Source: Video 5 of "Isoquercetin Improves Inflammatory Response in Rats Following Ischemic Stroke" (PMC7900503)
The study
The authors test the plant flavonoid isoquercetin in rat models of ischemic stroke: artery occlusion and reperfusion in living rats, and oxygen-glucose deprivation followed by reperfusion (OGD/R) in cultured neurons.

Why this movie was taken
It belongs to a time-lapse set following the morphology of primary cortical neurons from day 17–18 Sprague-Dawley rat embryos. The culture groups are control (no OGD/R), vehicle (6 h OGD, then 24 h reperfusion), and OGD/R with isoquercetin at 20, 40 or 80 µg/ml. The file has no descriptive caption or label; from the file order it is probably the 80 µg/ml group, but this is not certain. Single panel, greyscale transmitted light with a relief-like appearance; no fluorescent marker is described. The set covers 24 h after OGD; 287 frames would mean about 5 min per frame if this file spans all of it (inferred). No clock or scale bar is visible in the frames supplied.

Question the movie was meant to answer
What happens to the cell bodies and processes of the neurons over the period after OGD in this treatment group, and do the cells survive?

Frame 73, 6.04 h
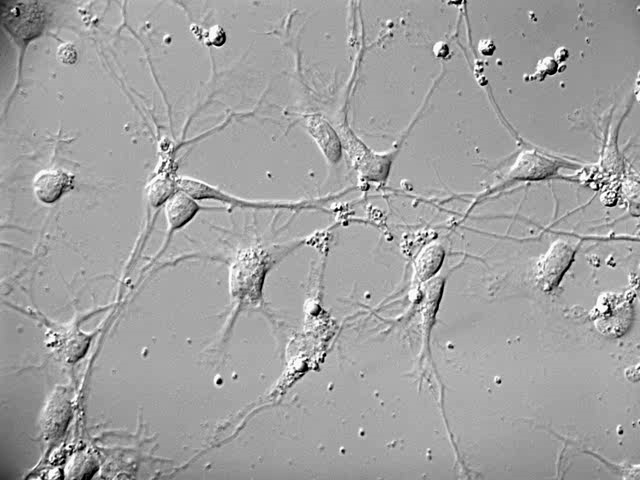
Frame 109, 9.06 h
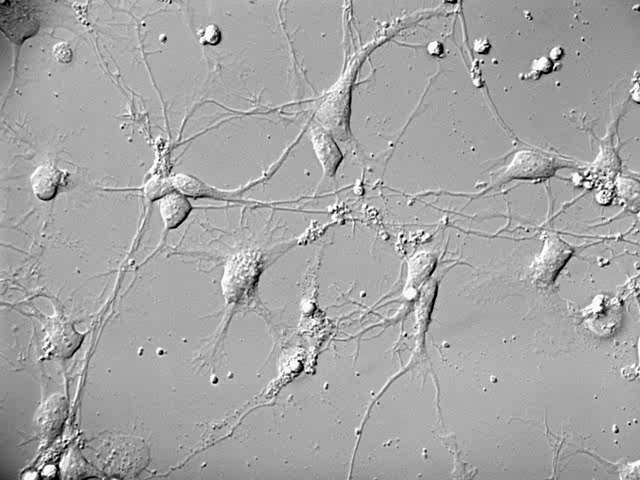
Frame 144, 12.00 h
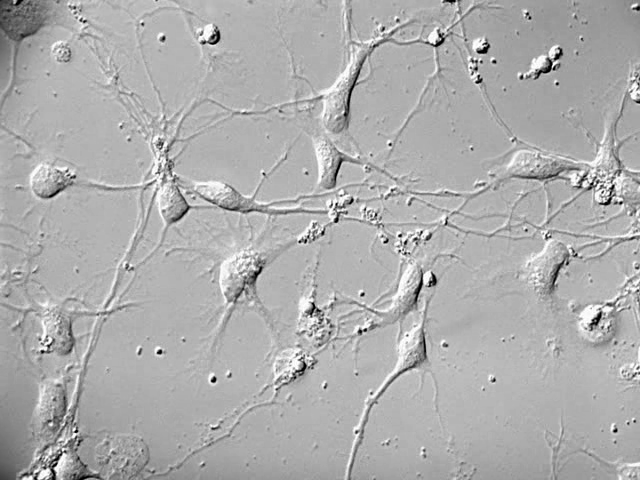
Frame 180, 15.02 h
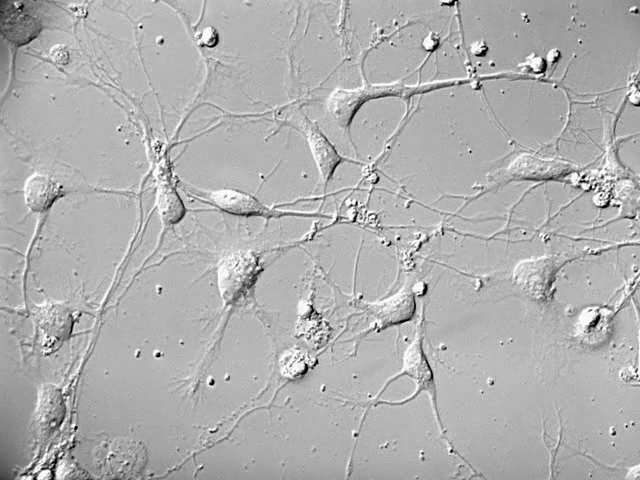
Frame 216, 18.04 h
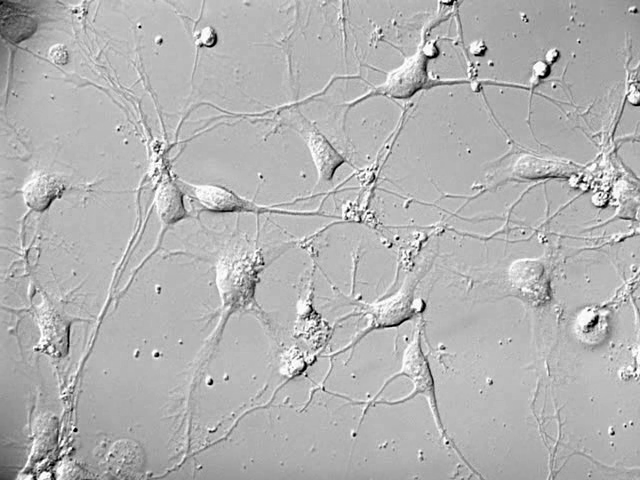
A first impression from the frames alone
Debris-like vesicles may be moved from a neurite onto the polygonal soma. Frames: at about 12.3 h a large vesicle cluster sits partway along the process; by 13.0 h that cluster is smaller and a row of similar beads lies at the soma edge where the process enters. The soma then stays loaded on that side. Established knowledge: objects bound to a neurite surface can be carried toward the soma. Inference: part of the soma's vesiculation could be adherent or engulfed debris collected from the neurites, not degeneration. New beads could also form locally.

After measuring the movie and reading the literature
Debris clump slides along a process onto soma
In one cell of a stroke-model culture, one clump of bead-like material slid about 15 micrometres along a process onto the cell body in about 40 minutes; what moved it and whether it was taken in are untested, and similar debris gathering has been filmed before.

What moved the clump, what kind of cell it is and whether anything was taken in cannot be tested in this unlabelled movie. What follows rests on one clump in one cell.

A many-processed cell in the 80 ug/ml group carries refractile beads partway along its upper-right process. They are there in the first frame, where the process meets a neighbour's tip, and remain when that neighbour collapses.

Between frames 149 and 157 the near part of the clump separates and slides down the process to the cell body, visible in every frame. Tracking gives about 45 pixels in about 40 minutes, roughly 15 micrometres, while free debris and the beads left behind move 2 pixels or less (scale inferred). Bead texture falls at the old site, passes along the bare stretch and nearly doubles at the soma edge. The observation is right, and the stated refutation, that the beads arise at the soma, is ruled out.

How long they stay is less sure. Beads are seen at the edge to frame 186. Raw texture stays raised to about frame 254, but reference debris texture rises too, and the corrected value falls back close to the starting level.

The interpretation is partly supported. Delivery of pre-existing beads is shown; that they are dead-cell debris is inferred. Granules fill the upper soma from frame 1 and whole-soma granularity hardly changes, so this delivery does not explain the soma's appearance.

The force is open. I favour the cell's own process, at about 55%. Against it, a raised ridge trails the clump and fades, and a neighbour's process reaches the adjoining junction at frames 149-151, when other clumps there move away from this soma. A neurite pushing from behind keeps about 33%. For the favoured reading, the junction beads begin to rearrange at 147-148, before visible contact.

An automatic detector recovers this event among 36 flagged patches here. Six regions viewed among 193 flagged patches in the other four movies were mostly migrating cells or debris shifting with neighbours. I found no second clean case, but coverage is too thin to show absence or any link to OGD or the drug.

The source passages and Fig. 5 use these movies for survival only; several figures were not opened. The behaviour is known: in injured cultures astrocyte processes gather corpses to the cell body, and a neuron is described pulling in a dead cell (PMC3312890). This is one further example, new only in its setting.

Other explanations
(1) A neurite from another cell pushes or carries the clump along the process, about 33%. For: trailing ridge, growth cone at the junction f149-151, other clumps moving at the same time. Against: rearrangement at f147-148 precedes visible contact, though thin filopodia could be missed. (2) A moving intracellular bulge or organelle-filled varicosity, about 10%. For: transmitted light cannot separate surface from inside. Against: discrete refractile beads like the nearby extracellular piles. (3) Local formation at the soma while old beads vanish, below 2%: against it, every intermediate position is seen. (4) Drift, focus or splice, below 1%. Separately, the soma's wider vesiculation is compatible with degeneration or ordinary granules; it precedes the delivery.

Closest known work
PMC3312890 (Loov et al. 2012; opened, passages read): 5-min time-lapse of injured neural cultures. Same: astrocyte processes adhere to dead cells and gather them closer to the cell body, debris is engulfed, and Video S5 is described as a healthy neuron that adheres to a dead cell by a process and pulls it towards the cell body. Differs: mouse stem-cell-derived mixed culture, scratch injury, whole corpses, uptake shown by staining and microscopy; that neuron died, while here the cell still looks intact at 24 h. Left as new: only the setting (rat cortical culture after OGD/R), a small bead clump, and this cell's survival, in 1 event. PMC5299216 (opened, passages read): beads on a fibroblast lamellipodium move rearward at about 46 nm/s; same direction, about 7 times faster, different cell. PMC2518865 (abstract only): surface particles carried inward along protrusions. PMC9635824 (abstract only): microtubule array flows to the soma in neurites; a possible motor, untested.

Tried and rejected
Drift and splices: rejected. Local bead formation: rejected by tracking. A large rise in whole-soma load: not found. The edge and centroid read-outs of a check fail after f155, because soma and junction beads dominate, and were not used. My earlier statement that the clump clearly stays for about eight hours is withdrawn: raw texture suggests it, normalised texture does not clearly. The first detector run gave no output; the faster one found the known event. The viewed candidates in movies 1-4 gave no clean second case. Other searches gave nothing closer.

